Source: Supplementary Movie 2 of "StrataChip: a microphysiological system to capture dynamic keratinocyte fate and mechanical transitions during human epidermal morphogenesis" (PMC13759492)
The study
The authors grow human epidermal tissue in a small PDMS device. Immortalised human keratinocytes (Ker-CT) are seeded on a collagen gel containing human neonatal dermal fibroblasts, which is fed through side channels. On day 3 the medium above the keratinocytes is removed to make an air-liquid interface. The authors examine the tissue by fixed and live imaging and single-cell RNA sequencing.

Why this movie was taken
It is part of the live-imaging description of the formed tissue; no perturbation is stated. White is Spy555-FastAct (F-actin, used to show the cells); blue is Spy650-DNA (nuclei). It was filmed by oblique-plane light sheet microscopy. The single panel appears to be a side-on (orthogonal) view; the caption does not state the orientation, whether it is a slice or a projection, or the culture day. Frames are 3 min apart; the printed clock runs from 0 to 330 min. Scale bar 20 µm.

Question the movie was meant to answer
What do the keratinocytes and their nuclei look like, and what do they do over time, at different heights in the living tissue?

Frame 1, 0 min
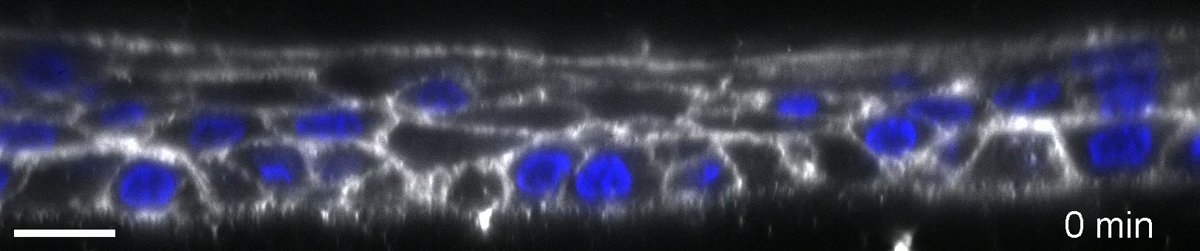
The tissue is a living human epidermis built from keratinocytes on fibroblast-containing collagen. In skin, basal keratinocytes attach to the matrix and divide. Some of their progeny leave the matrix, move up, flatten and differentiate into a barrier, while cadherin junctions tied to cortical actin hold the layers together. The movie asks how cell shape, nuclear shape and movement differ between these heights in unperturbed tissue.

The epidermis is already stratified, roughly 30 µm thick. Basal cells are tall or dome-shaped with large, rounded nuclei, and F-actin is strong along their lateral borders and where they meet the layer above, probably marking contractile, adhesive cortex. Suprabasal cells are wider and flatter with elongated nuclei, and the top cells are thin sheets outlined by closely spaced cortices. Few nuclei appear in those uppermost sheets, which fits terminal differentiation, but many lower cells also lack one here, probably because a thin section misses it.

The basal layer is uneven: in the close-up, narrow actin-rich profiles crowd beneath a broad suprabasal cell that bulges down between them. They could be squeezed basal cells or just the edges of cells cut by the section. The intense F-actin spot at the matrix may be a basal protrusion or part of a fibroblast.

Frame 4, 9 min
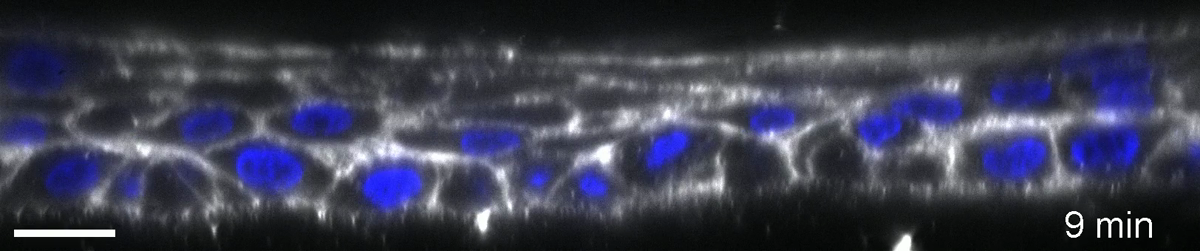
The living layers are probably sliding together over the matrix, carrying cells through the imaged section. Many nuclei at basal and suprabasal levels enter or leave within 9 min, far too fast for differentiation. Nuclei that stay in view shift about 1-3 µm in the same direction, whereas the F-actin-rich spots in the matrix barely move, which argues against simple stage drift. Replacement of nuclei implies roughly 1 µm/min across the section, plausible for migrating keratinocytes, though some focal drift remains possible.

The two neighbouring basal nuclei shrink smoothly as others grow, as expected for nuclei crossing the section; nothing here shows mitosis or death. In the close-up, a basal cell with a large nucleus replaces the narrow profiles and the suprabasal cell above looks flatter. Those profiles were therefore more likely cell edges than squeezed cells, and the stationary matrix spot now fits a fibroblast or other matrix-bound structure better than a protrusion from a moving basal cell.

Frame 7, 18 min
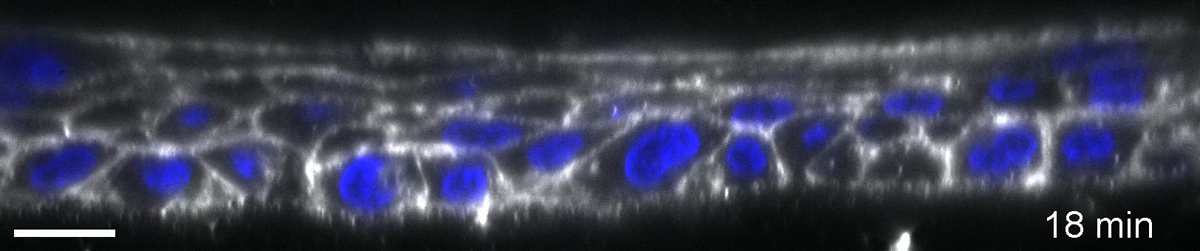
The layers are probably shearing rather than sliding as one sheet, with basal keratinocytes the most mobile. Over 9 min, trackable basal nuclei shift about 1.5-5 µm in a common direction and suprabasal nuclei about 1.5-3.5 µm, while the broad nuclei near the surface move little and the matrix spots stay put. Small basal nuclei vanish and others grow into view, whereas several suprabasal nuclei persist. This gradient corrects my "sliding together" and makes focal drift less likely. Basal crawling on collagen, with junctions dragging the layers above, would explain it, but the force is not visible.

In the close-up, a suprabasal nucleus fades smoothly while its cell outline remains, so it is probably leaving the section rather than being degraded. Below it, a thin profile appears over a basal cell and F-actin concentrates at their meeting point, perhaps a neighbour's edge wedging in or a junction under tension. That basal cell's nucleus rounds, then loses signal along one side; partial exit or indentation is likelier than mitosis, as no condensed chromosomes are visible.

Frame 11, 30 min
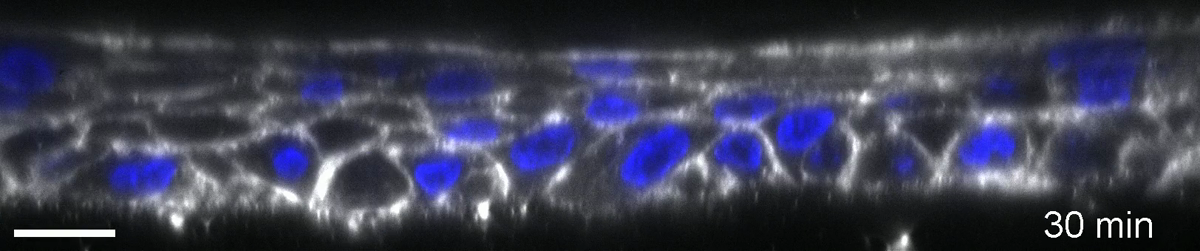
A rounded, actin-rimmed body now takes over the place of the indented basal cell. By 21 min that cell's nucleus is a crescent hugging it, by 24 min a sliver, and by 27 min gone, while the body widens into a nucleus-free profile. This favours real indentation over a simple partial exit, which then carried the nucleus out of the section. The body is probably a stiff, rounded neighbour; a vacuole or cell-in-cell arrangement is possible, and a mitotic cell cannot be excluded without its DNA in view. F-actin then thickens between it and the next basal cell, suggesting a contractile cortex or an obliquely cut border.

Tracked basal nuclei move about 1-5.5 µm in the same direction as before and suprabasal nuclei about 2-4 µm, so my basal-to-suprabasal gradient was too tidy: speed varies strongly among basal neighbours. Several suprabasal and upper nuclei also grow into view, showing exchange well above the matrix, while the established matrix spots stay put.

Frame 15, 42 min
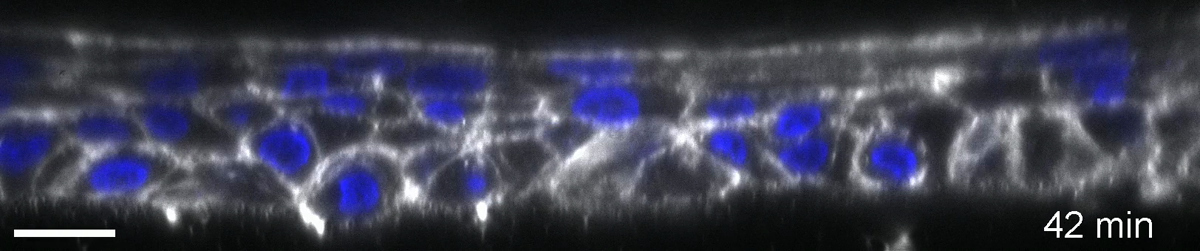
The basal keratinocytes keep trading places, probably by moving through the section rather than rising through the layers: no basal nucleus is seen to climb. At least three basal nuclei shrink and vanish within 12 min. Toward the middle and right, hazy F-actin fills two of the vacated profiles, as expected when the section grazes a departing cell's cortex. Several broad upper nuclei persist and shift only about 0-1.5 µm, against about 1-5 µm for basal nuclei, so the layers shear. Flat nuclei take longer to cross a section, however, so their persistence alone would exaggerate the difference between layers.

The rounded basal body now reveals a growing interphase nucleus, favouring an ordinary neighbouring cell over a vacuole or mitosis; its stiffness remains my guess.

In the close-up, a small basal profile broadens into a dome and gains a nucleus as its neighbour's fades. F-actin along its flank shifts to a bright node above it by 39 min, then spreads. This is probably a multicellular junction crossing the section, though brief contraction is possible.

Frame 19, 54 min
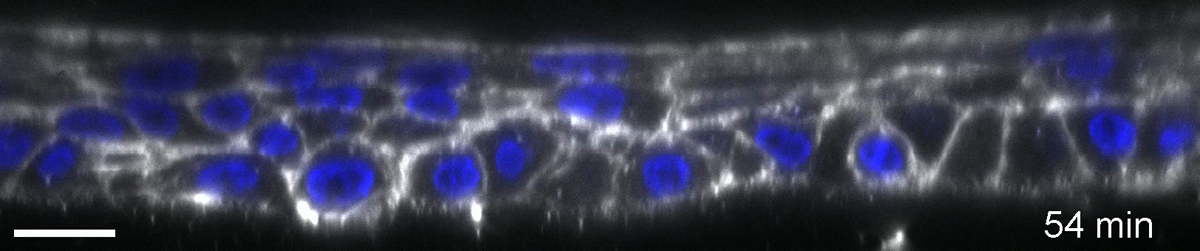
The basal keratinocytes are still streaming through the section, and this interval mostly catches arrivals. Six basal nuclei emerge as points or haze and enlarge smoothly, some reaching near full width within about 6-9 min, consistent with crossing at roughly 1 µm/min rather than with division. Trackable basal nuclei also shift about 3-3.5 µm in the common direction, suprabasal nuclei about 1.5-3.5 µm and most broad upper nuclei about 3 µm, so the layers move together here with little shear.

The hazy F-actin clears by 48 min into dark interiors with thin borders, so I now read it mainly as the cortex of arriving cells, not departing ones.

In the close-up, F-actin compacts beneath the suprabasal nucleus, then forms an arch. Below it, a nucleus-free wedge, narrow toward the matrix, is pinched between two basal cells and nearly closes by 54 min. That shape would suit a delaminating cell, but no nucleus or rounded upper body is seen, so a cell edge leaving the section is likelier. The actin may mark a tensed basal-suprabasal interface or an oblique cut.

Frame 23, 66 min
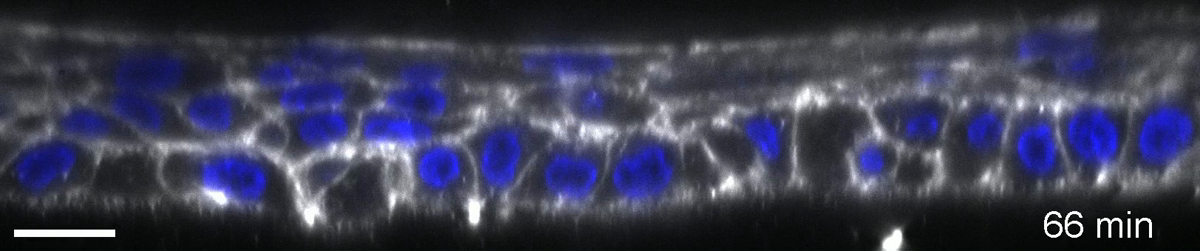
The basal keratinocytes keep migrating through the section, now with a hint of individual steering. Most trackable basal nuclei shift about 1-5 µm in the common direction, but toward the left one basal nucleus and the F-actin-rich spot beneath it creep about 1.5-2.5 µm the other way while other matrix spots hold still. That spot is probably this cell's own adhesion or protrusion, although an obliquely crossing cell could give the same shift.

On the right, nuclei grow into previously empty basal profiles, confirming that these cells had nuclei outside the section. One suprabasal nucleus dwindles over 12 min beneath a persistent upper nucleus.

In the close-up, a nucleus-free profile spreads under a large basal nucleus, which tilts, shrinks and almost disappears, resembling the 30 min event. Such overlap now looks like ordinary sloping cell borders, so a stiff neighbour is unnecessary. Two suprabasal nuclei enlarge above, but the basal nucleus does not climb. The F-actin wedge beside it resolves into two borders around a narrow profile, probably an arriving cell's flank.

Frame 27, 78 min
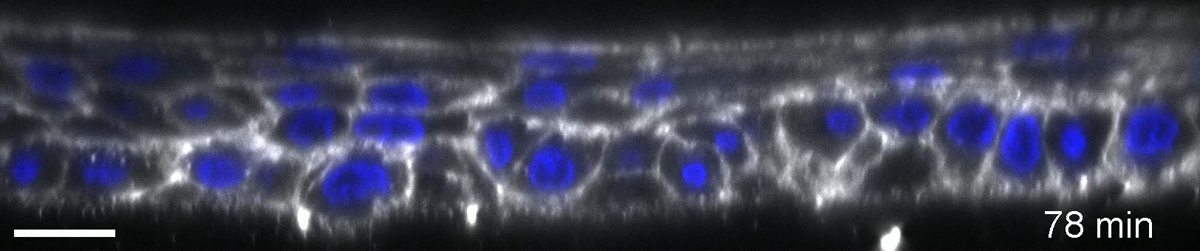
The suprabasal keratinocytes are now changing neighbours about as visibly as the basal ones, probably because several layers migrate through the section together. Three suprabasal nuclei on the left dwindle while others grow from specks, and in the close-up the upper of two stacked nuclei shifts about 3 µm against 1.5 µm for the one beneath, so adjacent layers can slip despite their junctions.

Below them, a nucleus grows from a speck to nearly full width in 6 min as its right neighbour's disappears, and the hazy F-actin between them sharpens into one curved border, as expected when a sloping cortex turns edge-on.

On the right, one basal cell loses most of its footing: its base spans about 8-9 µm of matrix at 66-69 min, fills with hazy F-actin, and narrows by 78 min to a foot ending in a bright spot, while its emerging nucleus sits high. A narrow basal process marks delaminating cells in mouse epidermis (PMC13120672), so this could be early delamination, but a sloping cell crossing the section would look the same.

I linked the leftward F-actin spot to the nucleus above it too readily: the nucleus now reverses while the spot continues the other way and fades.

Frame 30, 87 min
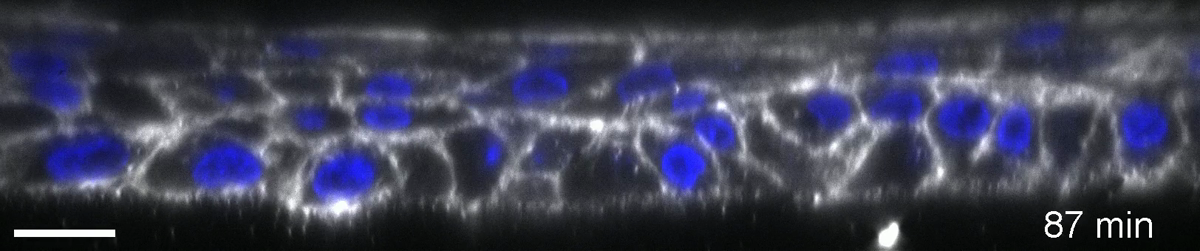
The tapered basal keratinocyte on the right now lifts its base off the matrix within the section, which would suit delamination. Between 78 and 87 min an F-actin border closes beneath it about 8-10 µm above the matrix, while nucleus-free profiles occupy the space below. Its nucleus keeps its height but is still enlarging, so the section is also moving through the cell, and a sloping border could give the same change. The whole field, matrix spots included, jumps about 1.2 µm upward between 84 and 87 min, so the rise shared by all nuclei is not tissue behaviour.

The basal keratinocytes also keep exchanging through the section, probably by sliding past one another along sloping borders. In the close-up, one nucleus gives way within 3 min to another entering from the right, while hazy DNA and F-actin signal lies over the newcomer, as expected if the departing cell's flank overlaps it. By 87 min the two-lobed nuclear profile has become one broad dome with a clear border. Nothing condenses or separates, so division is unlikely.

F-actin brightens beneath one basal nucleus, possibly new adhesion. Two matrix spots dim or blur only in the frame of the jump, which says little about their stability.

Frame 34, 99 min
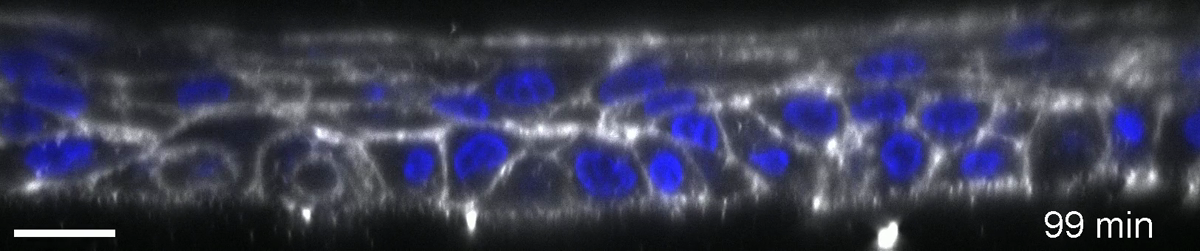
The basal keratinocytes still slide past one another, and here two departing cells are probably leaving rounded ends overlapped by their neighbours. In the close-up, one nucleus shrinks steadily from 87 min and is gone by 99 min, leaving an F-actin-rimmed ring inside a larger profile where faint DNA signal appears. A cell tip nested against an arriving neighbour explains this better than division, though engulfment is not excluded. The cell to its left shrinks similarly.

The two matrix spots beneath them are bright again from 90 min in their old places. They are therefore anchored in the matrix while cells pass over them: perhaps fibroblast processes, or adhesions or short protrusions into the collagen.

On the right, the cell that lifted its base stays in the second layer with a closed underside, and a neighbour's nucleus emerges beneath it from 93-96 min. Neighbours filling the vacated matrix is what delamination should produce, and its nucleus need not climb; but that nucleus is still enlarging, so an overlapping cell drifting into the section remains possible. Many basal and suprabasal nuclei shift a similar 3-4 µm, so shear is slight here.

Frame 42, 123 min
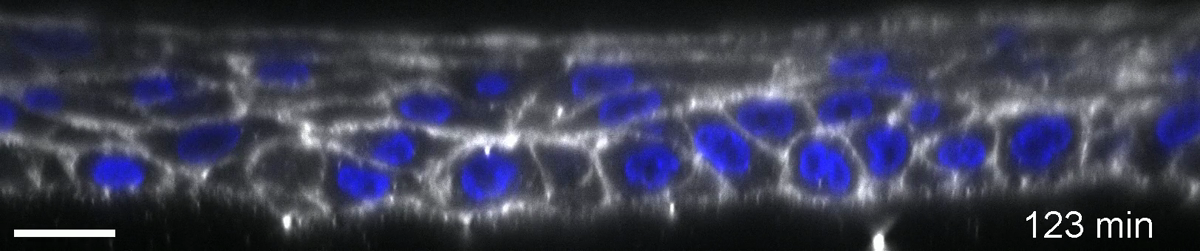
A basal keratinocyte left of centre gives up its place on the matrix and comes to lie over its neighbour, with the clearest upward nuclear shift so far. At 99-102 min its profile stands broadly on the matrix; its base narrows by 108-111 min, and by 117-123 min a border has closed beneath it while its nucleus rises about 2-3 µm and another nucleus grows below. This sequence fits delamination, but cells are crossing the section quickly, so a tilted cell could imitate it. On the right, the cell that lifted its base earlier keeps its nucleus at constant height above two basal nuclei.

The ringed profile resolves into one cell whose nucleus fills in by 108 min and is gone by 120 min. This favours overlapping cell ends over engulfment.

In the close-up, a two-lobed nucleus becomes one smooth oval between 108 and 114 min, probably because the section reaches deeper into an indented nucleus; division would run the other way. The nucleus to its upper left dwindles as one grows below. F-actin gathers at the cell's tapered foot, then spreads into a wedge, perhaps a neighbour's flank.

The matrix spot at a basal border dims by 114 min and partly returns in place by 123 min, so its F-actin varies while the site persists.

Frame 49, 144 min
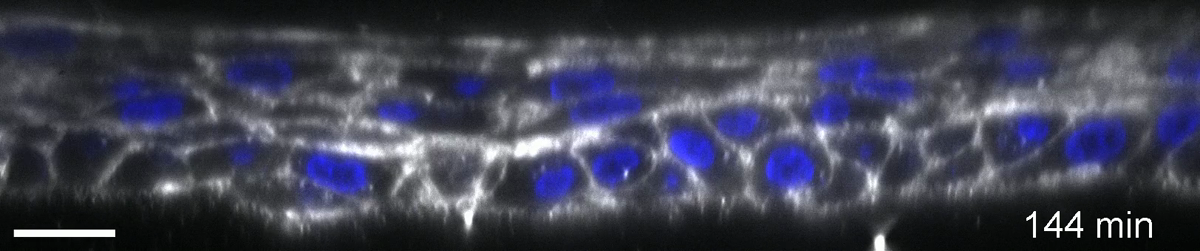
One basal keratinocyte is remodelling its foot on the matrix, probably by actomyosin contraction or a migratory adhesion. In the close-up, F-actin puncta appear beneath its nucleus at 126 min and merge into a mass by 129 min, while the nucleus loses its lower lobe and its underside rises about 2 µm. F-actin also peaks along the suprabasal interface at 132-135 min. By 144 min the nucleus has almost faded and the once-broad profile tapers to a bright spike at the site of the earlier matrix spot. A narrowing, F-actin-rich foot would suit delamination: in the paper's confocal movie of a delaminating cell, such a foot brightens as the base closes, with little nuclear rise. Here the nucleus fades first, so a departing cell's sloping rear is equally possible.

The cell whose nucleus rose flattens into a lens over its neighbour by 132 min, and its nucleus shrinks away by 138 min at that level, so it left the section without settling whether it had delaminated.

Elsewhere, basal nuclei vanish and arrive as before. Basal nuclei through the middle move about 5.5-7.5 µm in 21 min, those at the right about 2.5-3.5 µm, suprabasal ones mostly 5-6 µm and upper ones about 1-5 µm, so shear is clear but uneven.

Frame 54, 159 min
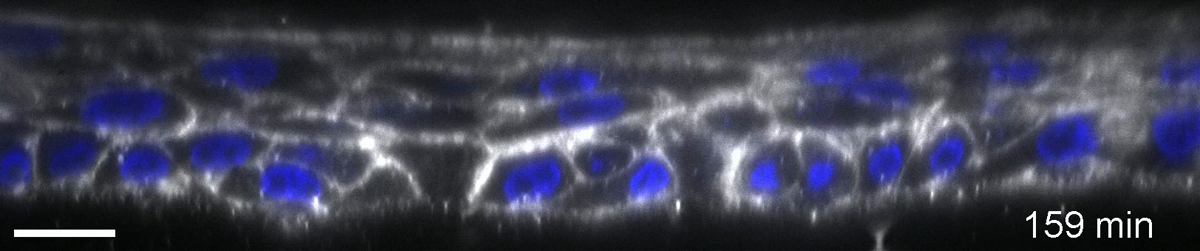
The basal keratinocytes are still streaming through the section, and the cell with the contracting foot passes out of view before its fate can be read. Its hazy F-actin wedge clears between 150 and 153 min into a dark, nucleus-free profile that widens along the matrix. This suggests the section had grazed a sloping cortex, so contraction need not explain the tapering, although delamination out of view is not excluded. Its spike stays in place while neighbouring nuclei move, then vanishes by 159 min, as expected if a matrix-anchored structure disassembles or leaves the section.

In the close-up, two nuclei fade by about 153 min as one below grows from a speck to full size. The central profile then opens into a similar dark space with little F-actin at its base, beside a thickened lateral border. Both spaces are probably cell interiors with nuclei out of view, though gaps in the basal layer cannot be excluded.

At least six other basal nuclei emerge or enlarge without visible mitosis. Basal nuclei travel mostly 4.5-5.5 µm, suprabasal ones about 2.5-5 µm and upper ones about 2-2.5 µm. The right matrix spot thins without moving, so it is less permanent than I assumed.

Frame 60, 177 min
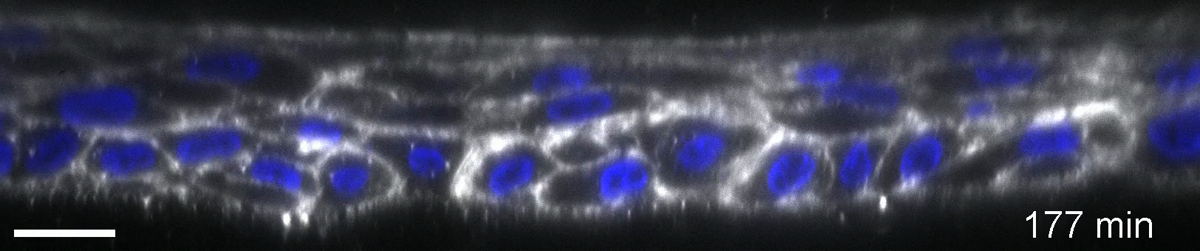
The basal keratinocytes now stream along the section almost without exchange: few large nuclei are lost over 12 min, where about half were lost earlier. Motion within the section continues, basal nuclei shifting about 2-3.5 µm on the left and 4.5-6 µm on the right, and most suprabasal and upper nuclei about 0.5-5 µm, so migration seems to have turned parallel to the section rather than stopped.

Both dark spaces prove to be cells rather than gaps in the basal layer. In each, a nucleus grows from haze or a speck: from 162 min in the close-up, and from about 171 min in the space left of centre. The close-up nucleus lies about 5 µm above its left neighbour's, but its cell still stands broadly on the matrix at 177 min with F-actin at its basal corners. A thin F-actin strand under its roof peaks at 171-174 min, perhaps a membrane fold or a neighbour's edge.

To the right, a basal nucleus vanishes by 165 min and its cell's rim collapses into hazy, thick F-actin. My assigning such haze mainly to arriving cells was therefore too narrow.

The right matrix spot fades as others brighten under basal cells, consistent with adhesion turnover.

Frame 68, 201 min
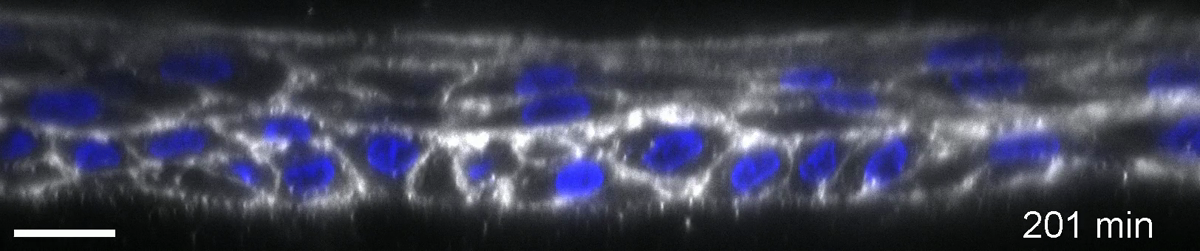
A basal keratinocyte narrows its footing on the matrix, probably beginning to delaminate. In the close-up, the cell whose nucleus sits high next to the brighter nucleus stands on the matrix at 177 min with its flanking borders about 14 µm apart near the base; by 201 min they are about 7 µm apart and F-actin fills the foot between them. Its nucleus stays in view at nearly constant size from 183 min, so the section is not simply sliding off the cell, and its near-constant height is no objection: in the paper's confocal movie the nucleus also starts high and the base then closes.

The basal keratinocytes stream mostly as a group, with little exchange. Three basal nuclei on the right keep the same order while travelling about 7 µm. Most basal nuclei shift about 5-8.5 µm and suprabasal and upper nuclei about 3.5-7 µm, so shear continues.

The brighter basal nucleus loses its dark, probably nucleolar, regions between 180 and 192 min and becomes more uniform. This could be early prophase, but without visible chromosomes or cell rounding, a changed section level is equally plausible. Above it, a nucleus-free profile flattens beneath thickening F-actin, perhaps a cell edge leaving the section. Matrix spots on both sides fade in place.

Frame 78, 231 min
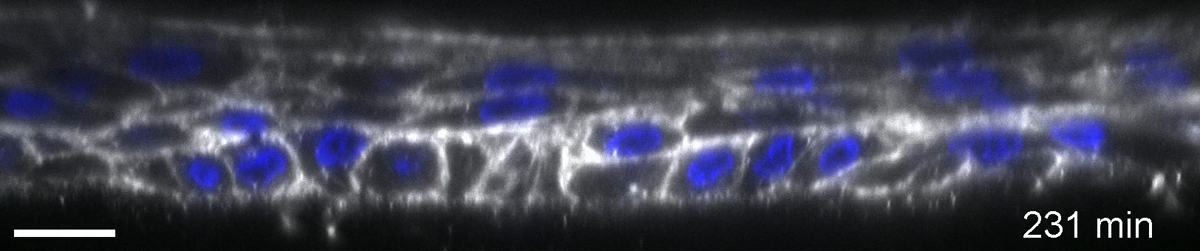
The lens-shaped keratinocyte now detaches from the matrix in the section, the best candidate here for delamination. Its F-actin base is at the matrix at 201 min, closes above it by 204-207 min, and lies about 6 µm above it by 231 min, while a neighbour's nucleus-free profile widens underneath. Its nucleus and those of its right-hand neighbours stay in view at similar size meanwhile, so a sloping border sweeping past is a weaker explanation, though a sideways-sliding overlap is not excluded. The nucleus flattens and rises only about 1 µm once a whole-field shift of 0.7 µm at 228-231 min is removed, so the base retracts upward more than the nucleus climbs. Mouse epidermal cells can delaminate within 30-60 min (PMC13120672).

In the close-up, the bright, uniform nucleus shrinks steadily and is gone by 225 min without visible chromosomes or cell rounding, so the early prophase I suggested now lacks support. It dims as it shrinks, whereas degrading nuclei in the paper's other movie brighten strongly and round up, so it probably left the section. F-actin thickens around it, then resolves by 231 min into steep borders between narrow profiles.

Elsewhere, nuclei grow from specks as two on the left fade. Basal nuclei travel about 7-11 µm and most upper ones about 7 µm, so shear is modest.

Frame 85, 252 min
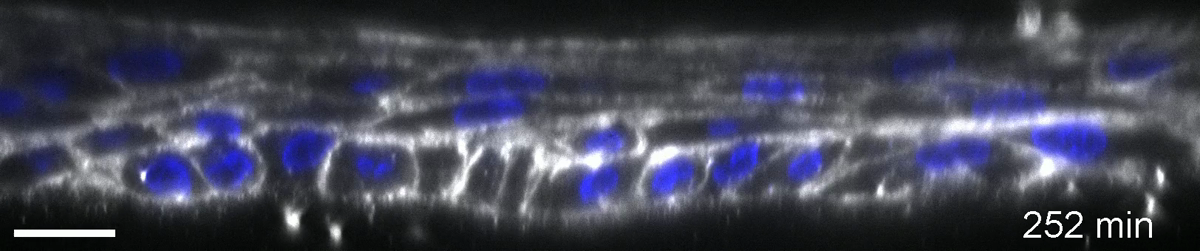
The lens-shaped keratinocyte now sits in the second layer, as expected after delamination, and a neighbour holds its former place on the matrix. In the close-up, the profile beneath it proves to be a basal cell: its nucleus emerges from haze at 234 min, is a speck by 237 min and nears full size by 246 min, with an F-actin border separating the two. The upper nucleus shrinks at nearly constant height and travels about 5.5 µm, between the 6-8 µm of most tracked basal nuclei and the 3-4.5 µm of those above, as a cell newly coupled to the upper layers might. Contact with the matrix outside the section cannot be excluded. The brightening F-actin at its underside and over the next basal cell probably marks tensed junctions or oblique borders.

Elsewhere, nuclei enlarge in basal cells without visible mitosis. Left of centre, two F-actin-rich structures brighten within the matrix and then hold still as basal cells pass above, fitting fibroblast processes or matrix-anchored protrusions.

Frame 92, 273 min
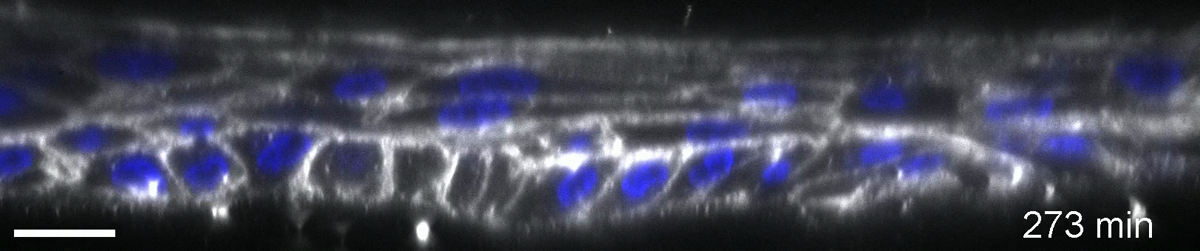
The basal-suprabasal interface is remodelling at the right edge, probably because one basal cell leaves the section and its neighbours' sloping borders replace it. In the close-up, the F-actin band beneath the suprabasal nucleus stays bright until about 267 min, then becomes diffuse. Its near part bends down and by 273 min ends in a hook close to the matrix. The large nucleus under it shrinks without rising, and hazy DNA signal appears in the blurred border. A partly torn or relaxed junction could look similar, but no gap is evident.

The lens-shaped cell's nucleus dwindles to a small profile at constant height in the second layer, above the nucleus of the neighbour that replaced it; its cell outline remains, so it is probably drifting partly out of the section. Further right, a second nuclear profile appears beside a basal nucleus by 270 min; without visible chromosomes, an arriving neighbour is likelier than division.

Most tracked basal nuclei move about 4-6 µm, most above about 1-3 µm, but two on the right drift the other way, so the shear is not uniform. The two matrix structures I likened to fibroblast processes largely fade as a new fixed one brightens nearby, so they were short-lived or left the section.

